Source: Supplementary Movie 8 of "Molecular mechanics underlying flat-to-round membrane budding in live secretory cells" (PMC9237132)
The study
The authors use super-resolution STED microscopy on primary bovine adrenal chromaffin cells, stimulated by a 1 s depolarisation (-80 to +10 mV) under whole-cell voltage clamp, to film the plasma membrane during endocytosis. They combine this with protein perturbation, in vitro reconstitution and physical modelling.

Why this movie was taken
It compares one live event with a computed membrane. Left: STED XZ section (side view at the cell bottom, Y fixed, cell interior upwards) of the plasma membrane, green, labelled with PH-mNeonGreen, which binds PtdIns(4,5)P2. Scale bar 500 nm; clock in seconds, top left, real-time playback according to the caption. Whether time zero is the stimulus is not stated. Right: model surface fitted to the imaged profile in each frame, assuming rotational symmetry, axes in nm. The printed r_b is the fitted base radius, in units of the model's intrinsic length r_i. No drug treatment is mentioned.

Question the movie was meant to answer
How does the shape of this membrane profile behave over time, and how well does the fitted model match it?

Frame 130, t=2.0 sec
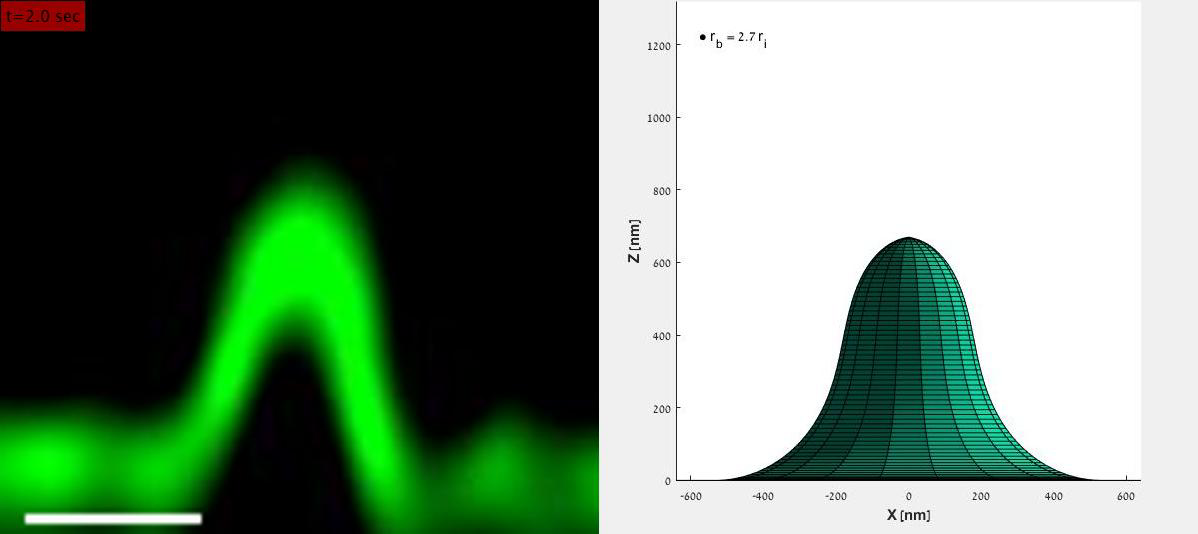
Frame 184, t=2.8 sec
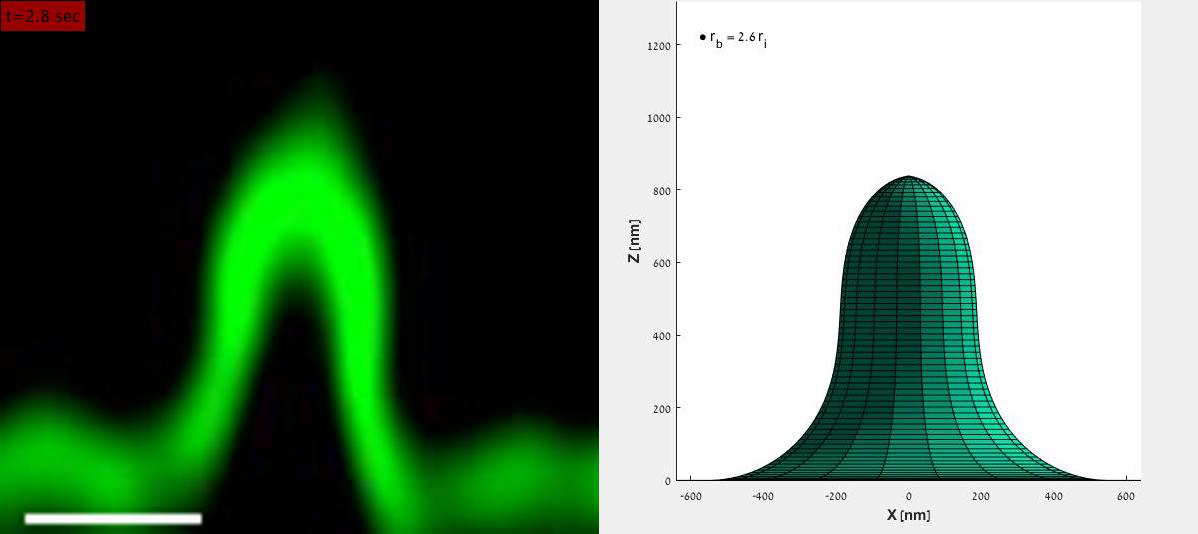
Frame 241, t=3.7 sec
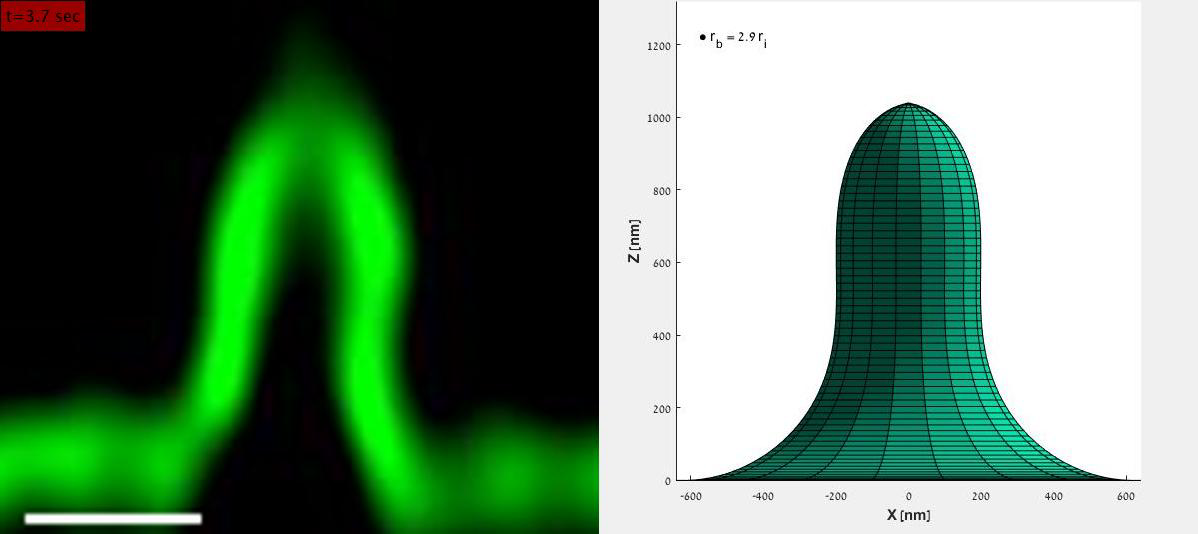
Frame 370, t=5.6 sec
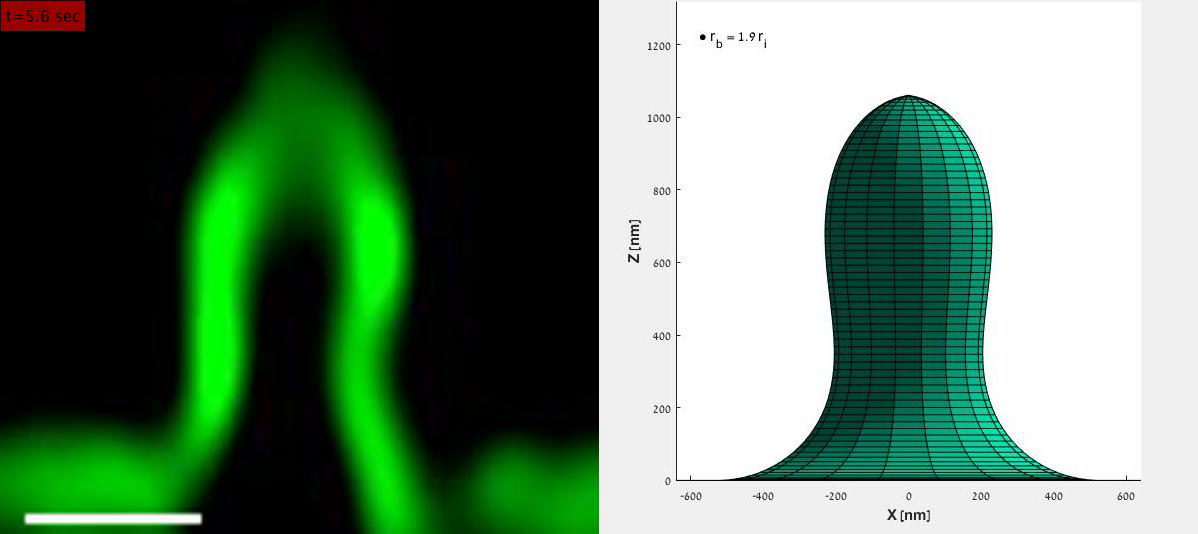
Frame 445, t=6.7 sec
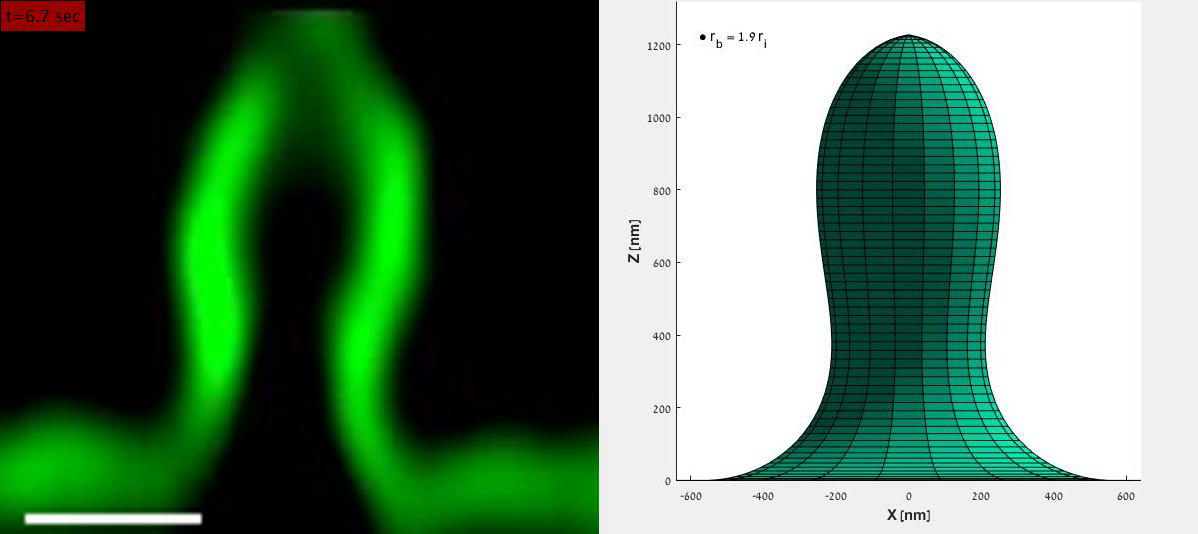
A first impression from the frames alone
The fit's length unit r_i appears to more than double, and is larger when the head is swollen, possibly reporting falling membrane tension. The drawn foot narrows modestly, from roughly 540-560 nm during elongation to about 420-430 nm at the end, while r_b falls from nearly 3 to 0.9 r_i. If the drawn foot edge is r_b, the implied r_i is about 190-200 nm near 1.3 and 3.7 s, about 400 nm with the swollen head at 8.7 s, about 260 nm when the head slims near 11.6 s, and about 460 nm at 15.6 s. In standard membrane mechanics the intrinsic length scales as the square root of stiffness over tension. With constant stiffness, this would mean tension falling several-fold as the head expands. The drop in r_b would then reflect softer mechanics as much as a closing base. The inference depends on how r_b and r_i are defined, and the noise is large: frame 30 alone implies about 390 nm.

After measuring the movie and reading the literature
Budding fit hides a large fitted tension drop
In one movie of one membrane bud swelling inside a hormone-secreting cell, most of the printed fall in "base radius" comes from the fit's own length unit more than doubling, which the authors' model would read as four- to five-fold lower membrane tension; whether tension really fell was not tested.

No tension probe, osmotic test, second event or original fit file was available, so nothing here shows that tension changed. The claim is about one fit to one bud.

The bud rises from the cell's lower membrane, stretches and swells into an Omega shape. The printed r_b falls from nearly 3 to 0.9, which invites the reading that the base is squeezed shut. But the number is a ratio: base radius over r_i, a length set by stiffness over tension.

I separated the two by solving the authors' equations and fitting all 516 kept drawn surfaces without the printed value. The ratio reproduces the label (r=0.997, offset 0.09). From 2-3.5 s to the end the base narrows 18% (540 to 444 nm) while r_i goes from 211 to 452 nm. At the paper's fixed stiffness, tension falls from 1.0 to 0.2 uN/m, below the stated 0.5-1.2 in 225 of 516 frames, and pull from 2.8 to 1.0 pN. r_i follows head width, as it must in a model without pressure.

Does the image demand it? Partly. In 53 sampled frames, free half-width fits give 160-200 nm in the first 5 s and 343 nm at the end, less than drawn. Only after 13 s (10 frames) does the early value clearly fail, by 16-28 nm. From 5 to 13 s a fixed 240 nm fits within 1.4 nm of the free fit, so the drawn mid-movie rise and dip are not established. A single 270 nm costs 3.4 nm of pooled rms; with it the base shows no fall, whereas with r_i free the image base falls from 543 to 468 nm. The bud top runs off the image and Z resolution is 150-200 nm.

Cause is untested. Fixed tension plus 2-3 Pa of luminal pressure fits 3 of 3 late surfaces to 10-14 nm, with a base that does close. Slice drift and asymmetry remain possible. The authors' constant-area, constant-force scheme gives one dip, then effective tension about 1.45-fold higher, so it does not explain a sustained fall; drawn area grows from 1.3 to 2.5 um2.

The paper states that tension was fitted and gives a range; Fig. 7 and Supplementary Figs 6-7 show no time course, and Fig. 7f appears to plot a longer, different event. Enlarging Omega profiles, and tension acting on them, are known. What is left is a caution about this movie's label: most of its fall is in the unit.

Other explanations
1. Luminal pressure at fixed tension (untested in the cell). Holding r_i=210 nm and adding about 2-3 Pa fits 3 of 3 late drawn contours tested to 10-14 nm rms. For: it removes the need for a tension change. Against: this is worse than the authors' model on their own contours (1-2 nm, as expected), it was not fitted to the image, and the scan was coarse. Its base radii fall 480, 420, 390 nm, so under this rival the base does close. 0.3.
2. Area constraint: fitted gamma as the bud's own multiplier, not reservoir tension. On the authors' constant-area, constant-force path the solved effective tension is 0.99, 0.59, 1.12, 1.45, 1.51, 1.48, 1.48, 1.45 for r_b 2.5 to 0.8: one dip, then a rise, not the sustained fall seen here. Area in the drawn fits grows 1.3 to 2.5 um2, about 20% of it after 5-7 s. 0.15.
3. Fit trade-off and geometry: visible asymmetry, off-axis slice or slice drift, cropped top, forced symmetry. Late half-width misfit is 17-26 nm, whole-skeleton misfit up to 58 nm. Cannot be excluded with one slice. 0.33.
4. Constant r_i with a closing base. Not cleanly excluded: 270 nm costs 5.6-10.6 nm at 1-5 s and 6.6 nm at the end. With it, fitted r_b shows no fall (464, 418, 445, 463, 501, 535, 520, 469, 513, 494 nm), but with r_i free the image r_b does fall, 543 nm (2-3.5 s) to 468 nm. 0.1.
5. Change in stiffness or coat: not testable here.

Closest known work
Nearest: PMC9237132 (opened; source): same model, gamma free in each frame, one gamma range given. Left as new: the trend of r_i in Movie 8, its share of the printed ratio, and that 225 of 516 frames fall below the stated range.
PMC5013665 (opened, passages): plasma-membrane tension in chromaffin cells changes Omega-profile shrinking; altered by actin drugs and osmolarity, not read from shape.
PMC10761761 (opened, passages; review): Omega-profiles enlarge or shrink, with osmotic pressure and tension gradients as causes; head enlargement is thus known.
PMC11580022 (opened, passages): tethers show no detectable tension propagation over 6-12 um in 6 of 6 chromaffin cells; no single-bud reading.
PMC11166961 (opened, passages): related budding model with a base coat; no per-frame tension found.
PMC4627814 (search abstract only): fits endocytic profiles with pressure and a rigid coat.

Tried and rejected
Drawn foot not being r_b: rejected (r=0.997). Fixed r_i as a description of the drawn fits: rejected; in the image it is only disfavoured, clearly so after 13 s. Constant-area, constant-force path as the cause: no sustained fall, despite one dip to 0.59 at r_b=2.2. Skeleton fits with free baseline hit their upper ratio bound in 5 of 36 frames (1, 31, 61, 151, 271), all in the early part, so half-width fits were preferred. Movie 7: early-frame fits and the all-frame correlation of -0.35 are invalid because axes and label were picked up; two attempts at a clean check failed. A tension claim beyond this fit: not made.

